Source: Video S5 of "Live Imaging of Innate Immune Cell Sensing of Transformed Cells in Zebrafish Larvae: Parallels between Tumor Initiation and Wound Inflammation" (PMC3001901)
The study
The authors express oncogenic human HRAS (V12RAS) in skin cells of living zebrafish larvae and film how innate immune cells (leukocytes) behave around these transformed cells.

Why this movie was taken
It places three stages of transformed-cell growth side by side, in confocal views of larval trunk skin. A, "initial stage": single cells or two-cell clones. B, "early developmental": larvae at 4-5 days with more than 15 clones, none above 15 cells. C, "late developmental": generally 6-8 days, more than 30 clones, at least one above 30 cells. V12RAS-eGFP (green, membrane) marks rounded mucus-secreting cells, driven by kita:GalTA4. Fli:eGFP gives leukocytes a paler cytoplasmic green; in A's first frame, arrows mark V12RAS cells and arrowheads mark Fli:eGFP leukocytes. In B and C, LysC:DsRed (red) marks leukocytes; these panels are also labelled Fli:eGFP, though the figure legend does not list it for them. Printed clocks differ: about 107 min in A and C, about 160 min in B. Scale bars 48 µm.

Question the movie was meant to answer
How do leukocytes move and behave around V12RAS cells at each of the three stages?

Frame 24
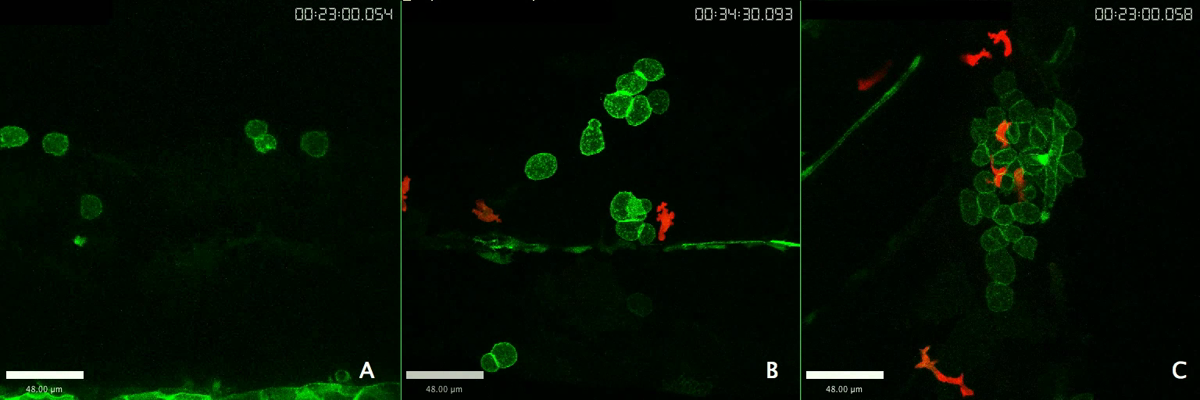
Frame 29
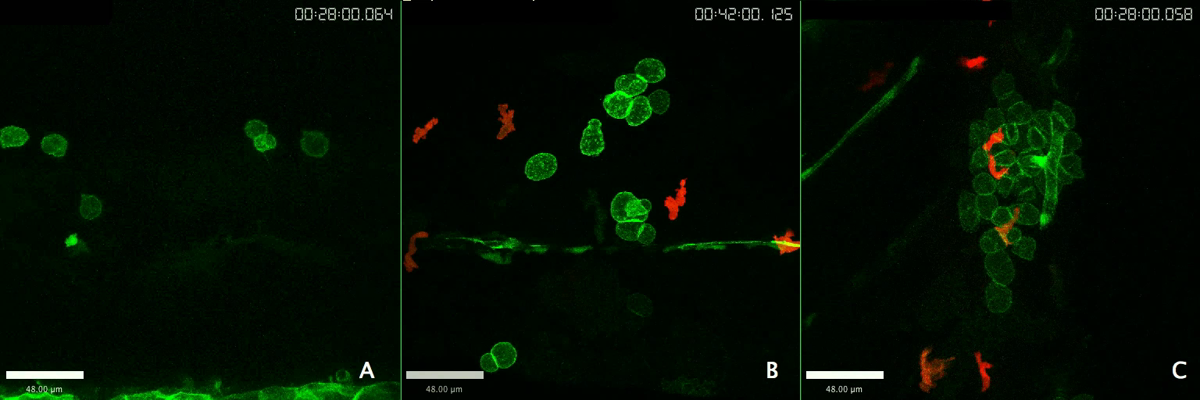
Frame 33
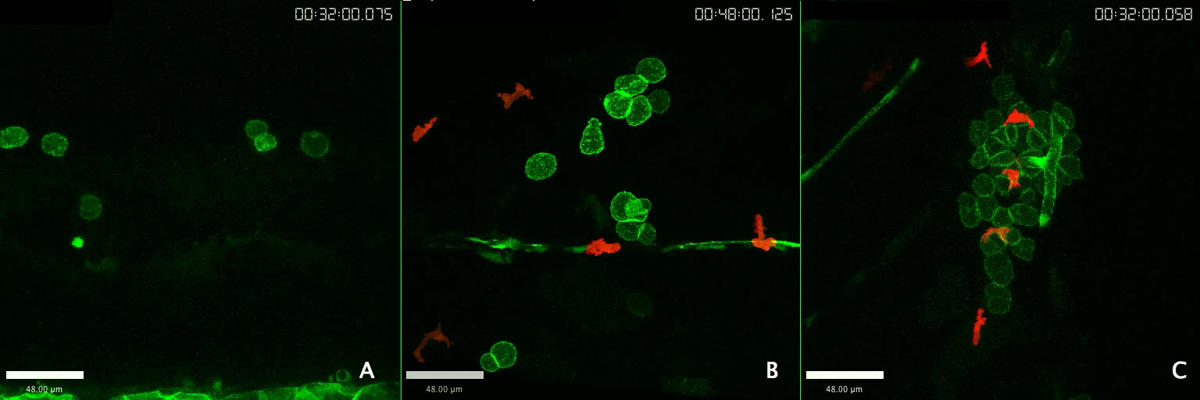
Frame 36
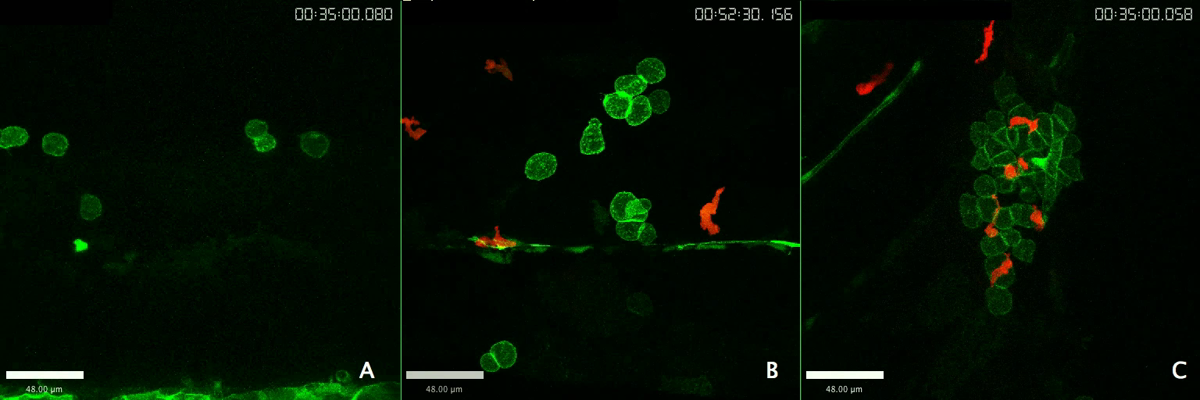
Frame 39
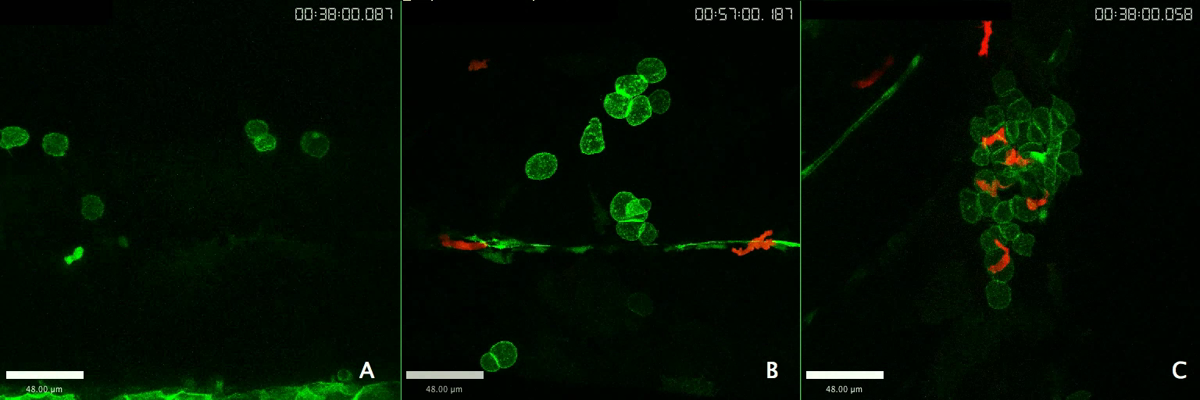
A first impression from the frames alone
A very bright eGFP cell stays near one V12RAS cell for about 80 min and traces a small loop. The notes describe this cell piecemeal as compact, pausing or fading. Across the sheets it reads as one object. It appears small and bright at frame 23-24 and becomes round, angular, two-lobed and round again. It drifts away, dims, swings around and returns beneath the same V12RAS cell near frames 83-95. Its positions stay within a patch of about 35 x 25 µm, while pale Fli:eGFP leukocytes in the same panel come and go. It is often far brighter than those leukocytes. If it is one leukocyte, long retention already occurs at the initial stage, against the simple view that only large clones hold leukocytes. The brightness could mean a rounded or shallower cell, a cell type with higher Fli expression, or a phagocyte loaded with eGFP from an earlier V12RAS cell. Identity across its dim interval (about frames 48-59) is inferred.

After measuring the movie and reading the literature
Bright roaming immune-like cell near a cancer-gene cell
One small, very bright green cell wandered for about 83 minutes in a patch of skin near one cancer-gene cell without visibly touching it, no nearer than chance would often put it, and it resembles a small immune-cell type the authors had already named.

The tests that matter most for the first reader's idea came out against it or could not be run. The cell makes no contact with the V12RAS cell in any of 84 frames, with a smallest edge gap of 10 um in projection. Dropping the same track at random over the panel leaves it as near to a V12RAS cell a third of the time (33.5%). Its type needs neutrophil and macrophage reporters, absent from this panel, and no Fli:eGFP flank skin without V12RAS was available.

What is seen is sound. One very bright green cell, the only bright mover detected in panel A, was tracked from frame 24 to 107, including the dim stretch where identity had been inferred. It stayed within about 35 x 26 um, travelled 188 um, and returned near frame 81 to a spot it left near frame 38. Changing lobes show a living, motile cell. It is far brighter than the pale leukocytes nearby.

The dimming is most simply depth: the halo grows as the cell moves down-image (r = 0.90) while the V12RAS cell stays steady, and it finally blurs away. That is inference without the z-stack. Its sudden start is less clear. A pale cell arrives at frame 23, the bright cell appears at 24, and a pale cell leaves from 28 while the bright one stays. Two crossing cells are likelier than one changing brightness.

The best match is a leukocyte class the paper names, carrying Fli:eGFP but neither LysC nor MPO. In S7B, 14 measurements of such cells give 37-52 um2, against 34-56 um2 here, and they also pause and move. Speed argues against it: 0.038 um/s here, 0.248 published for that class, 0.057 for macrophages. A macrophage loaded with V12RAS-eGFP remains possible. A kita-driven cell is less likely: kita-only S3C holds no persistent bright mover, and the same detector found bright synthetic cells in 35 of 35 frames.

The source paper probably plots this path. Figure 3A has a yellow track entering from the left and making the same loop, with an orange track overlapping. It does not remark on the brightness or long stay. Its 4-minute retention counts cells touching V12RAS cells, so this cell does not contradict it. The observation is real but is one cell; retention by an early transformed cell is not shown.

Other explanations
Macrophage loaded with V12RAS-eGFP debris (about 20%). For: slow speed; the paper shows engulfment and larger debris in macrophages. Against: label looks uniform, cell is small, no engulfment seen. Not testable without a second colour.
Motile kita-driven eGFP cell (about 8%). For: one GFP colour cannot separate Fli from kita; melanocyte progenitors express this transgene. Against: kita-only S3C shows no persistent bright mover, only brief faint candidates; the same detector found pasted synthetic cells in 35 of 35 frames at amplitudes 230 and 60, but 13 of 35 at 30. One field only.
Pale cell turning bright, or depositing a bright body (about 7%). For: a pale cell arrives at frame 23 and pale signal falls at 24-27; the authors' yellow track seems to join the two. Against: a separate pale cell leaves at 28-34 while the bright one stays.
Other or unknown cell (about 5%).
Separate from identity, real non-contact retention by the V12RAS cell: about 5%. For: two returns to one spot 23-24 um from its centre. Against; an anatomical niche would do the same.
Several cells passing through: rejected by the continuous track.

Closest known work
PMC3001901 (opened): nearest; same movie, plots tracks at this site and defines a matching small Fli+LysC-MPO- class. Left as new: only the measured long local stay, slow speed and non-contact of 1 cell, of uncertain identity.
PMC7226149 (passages opened): review restating early leukocyte recruitment and retention around pre-neoplastic cells; no such single cell in the passages read.
PMC3000817 (passages opened): the kita/HRAS line, expressed in melanocyte progenitors; bears on the kita-cell rival.
PMC7237208 (passages opened): compact, highly motile amoeboid metaphocytes in skin at 22 dpf; similar shape, different age and marker, and fast.
PMC4221567, PMC8891495 (search abstracts only): Ras larval epidermis with neutrophil and macrophage responses; no matching cell in the abstract.

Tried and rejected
Identity break at frames 48-59: rejected, track continuous.
Contact with the V12RAS cell: none, minimum edge gap 10.1 um.
Nearness beyond chance: not supported, 33.5% of random placements as near (mask edges and one fixed field make this approximate).
Duplicated or frozen frames: none at a 0.3 grey-level threshold.
Label loss as cause of dimming: unlikely, signal recovers and halo grows.
Automatic pale-cell tracks as speed comparison: fragmentary (8.7, 6.9, 4.2 um/min), some slow entries are V12RAS-cell edges; used loosely.
Kita-only S3C: negative for bright movers, and now backed by a synthetic positive control; weak for faint ones.
S7 frame interval not established, so S7B steps were not turned into speeds and the published speed mismatch stands.

